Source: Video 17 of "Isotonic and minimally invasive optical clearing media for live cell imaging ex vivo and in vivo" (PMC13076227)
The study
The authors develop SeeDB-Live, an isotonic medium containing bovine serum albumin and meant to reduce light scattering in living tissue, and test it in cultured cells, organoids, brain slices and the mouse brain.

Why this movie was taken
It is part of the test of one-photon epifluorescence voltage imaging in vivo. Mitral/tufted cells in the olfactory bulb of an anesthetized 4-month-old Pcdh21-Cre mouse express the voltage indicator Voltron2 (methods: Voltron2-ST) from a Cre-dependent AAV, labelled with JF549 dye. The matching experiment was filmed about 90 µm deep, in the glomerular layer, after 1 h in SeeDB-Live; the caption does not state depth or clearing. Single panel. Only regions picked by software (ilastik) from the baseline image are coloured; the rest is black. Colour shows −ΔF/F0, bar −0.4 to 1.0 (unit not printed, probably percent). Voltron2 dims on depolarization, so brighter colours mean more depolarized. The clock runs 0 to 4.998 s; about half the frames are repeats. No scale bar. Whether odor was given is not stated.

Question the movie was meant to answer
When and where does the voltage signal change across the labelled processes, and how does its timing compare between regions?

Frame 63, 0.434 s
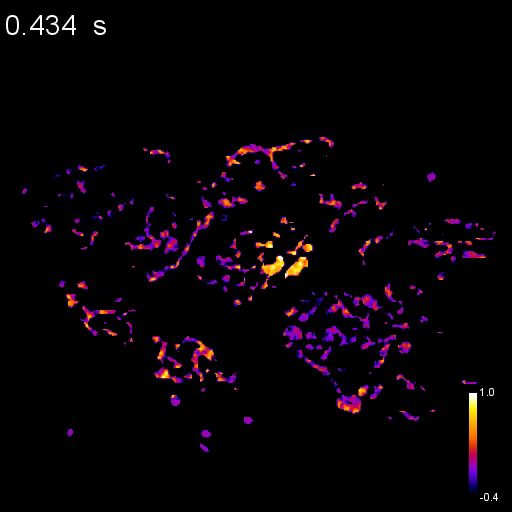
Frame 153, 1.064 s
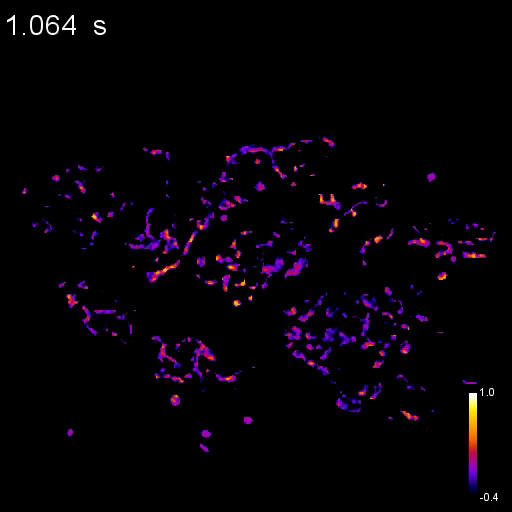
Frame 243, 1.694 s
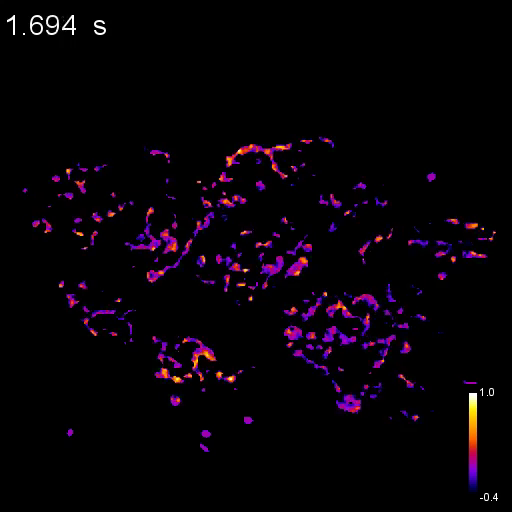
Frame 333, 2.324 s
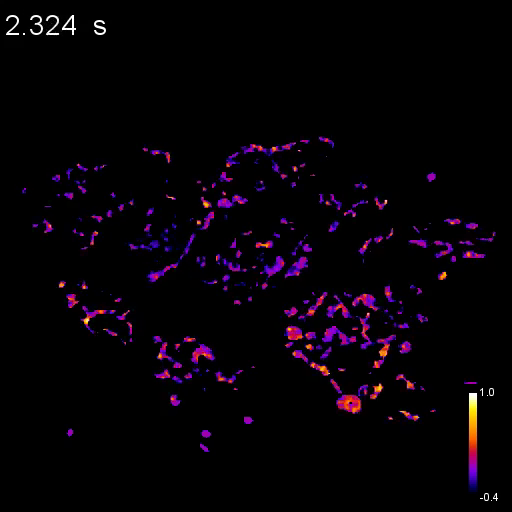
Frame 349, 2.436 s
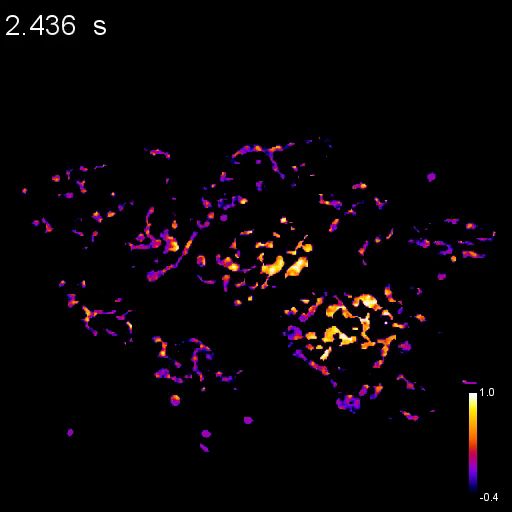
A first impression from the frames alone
Two neighbouring glomerulus-like groups keep a shared rhythm near 2.1 Hz but fire at different phases. Seen: the thick central processes begin firing in ten successive cycles (0.434, 0.938, 1.400, 1.904, 2.422, 2.898, 3.374, 3.808, 4.340, 4.802 s), at intervals of 0.43-0.53 s. In nine cycles they follow the core's last peak by 56-112 ms. Known: mitral and tufted cells lock to breathing at different phases, even without odor. Inference: breathing-driven input probably arrives with a different latency in each glomerulus. A subthreshold and spiking phase map across glomeruli, read from dendrites in one widefield view, would be valuable. Breathing was not shown and there are only ten cycles.

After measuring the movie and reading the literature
Two neighbouring glomeruli share a rhythm, differ in phase
In one anesthetized mouse, dendrites in two neighbouring smell-processing units fired about twice a second, one group leading the other by about a tenth of a second in 10 of 10 cycles, and the source paper already plots this.

The tests that would settle the cause could not be run: there is no breathing trace, no cell-type label and no second animal. What follows concerns one pair of dendrite groups in one 5 s movie.

Mitral and tufted cells carry the output of the olfactory bulb, and each sends its main dendrite into one glomerulus. The first reader saw two neighbouring groups flash at about 2.1 Hz, one after the other. This is in the pixels. All ten burst onsets were recovered, with a cycle of 0.485 ± 0.031 s. A core peak comes 50–175 ms before the thick processes in 10 of 10 cycles, against a median of 3 when the core spikes are shifted in time. The median lag is 105 ms, about 78°, and half-regions give 73–80°. One group is bright while the other is dark, so lamp flicker is unlikely.

Several measurements limit the claim. The reader's rule holds in eight, not nine, cycles. The groups fire together twice. The core sometimes spikes again after the thick onset. The wave in the rest of the field peaks at 4.19 Hz, and each group locks to it only moderately (0.54 and 0.49). The isolated spots I first used as controls have constant colour and control nothing.

Breathing is the likely pacemaker: the rate fits anesthetized mice and the authors call the mean wave sniff-coupled. Yet the paper never mentions respiration or airflow, and its reference is the mean fluorescence. A different input latency in each glomerulus remains untested. Tufted and mitral cells also prefer different sniff phases without odor, about 212 and 404 ms after inhalation, so cell type or inhibition could give the lag.

The source paper already plots the result. The groups are its subclusters C2-2 and C4-2. Fig. 6n shows C2-2 bursting with each wave. In Extended Data Fig. 10b, by my reading, C4-2 leads in 9 of 10 pre-odor bursts. Extended Data Fig. 10c gives their spike phases, and 10d maps phase for every cluster without and with odor, C4 just before the wave's peak and C2-2 just after. Extended Data Fig. 9 shows other experiments. The nearest independent paper opened, PMC7378796, reports sniff locking at cell-type-specific phases without odor. Only the pairwise lag as a number is left.

Verdict: a correct reading of the movie, already plotted in the paper and consistent with known sniff locking. Interest is low.

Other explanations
The first three concern the cause of the lag and can hold together with breathing drive.
1. Input latency differing between glomeruli (the reader's idea). For: different glomeruli. Against: input not measured. About 0.4.
2. Cell type: different mixes of tufted and mitral cells. For: under ketamine/xylazine they peak at 212 and 404 ms after inhalation; the paper treats each subcluster as most likely one neuron. Against: the 105 ms lag is shorter; types not identified. About 0.35.
3. Local inhibition or intrinsic bursting delaying one group. No direct evidence either way. About 0.2.
4. Rhythm independent of breathing (intrinsic or anesthetic). For: rest-of-field wave peaks at 4.19 Hz. Against: expected breathing range. Needs airflow; about 0.15.
5. Artefact (lamp flicker, motion, median baseline, repeats). Against: one group bright while the other is dark in the same frames, zero-lag correlation only 0.06, spike-like 14–30 ms transients. The constant spots cannot exclude it. About 0.03. The 25-frame median F0 suppresses slow signals, so subthreshold phase should not be read from the movie.

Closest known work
PMC13076227 (source, opened): same field and groups, no-odor phase map. Left over: only the pairwise lag as a number (105 ms, 10 of 10 cycles).
PMC7378796 (opened), nearest independent paper: sniff locking without odor in anesthetized mice, tufted and mitral cells at different phases, breathing measured. Differs: whole-cell and calcium imaging of cells, not dendritic voltage of several glomeruli at once.
PMC8813909 (passages opened): ArcLight signals in receptor input follow 2–4 Hz breathing during odor.
Openings only, not opened: PMC6597857, PMC8059884, PMC5179112. Fukunaga 2012, Igarashi 2012, Iwata 2017 seen only as citations.

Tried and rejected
Flicker or motion: rejected by opposite states in the same frames and zero-lag correlation 0.06. Chance alignment: rejected by phase-randomised and circular-shift nulls. Isolated spots as controls: rejected as invalid, because their colour is constant. Strict "last peak" rule: gave eight, not nine, of ten. Spike-phase test in a check (core R 0.76, p 0.02): superseded by a check. Two scripts stopped on an array error; the reference-wave and null tests were rerun in a check, the pixel-wise phase map was not. Tests that cannot be run: phase against airflow, nostril block, cell-type identity, second animal.

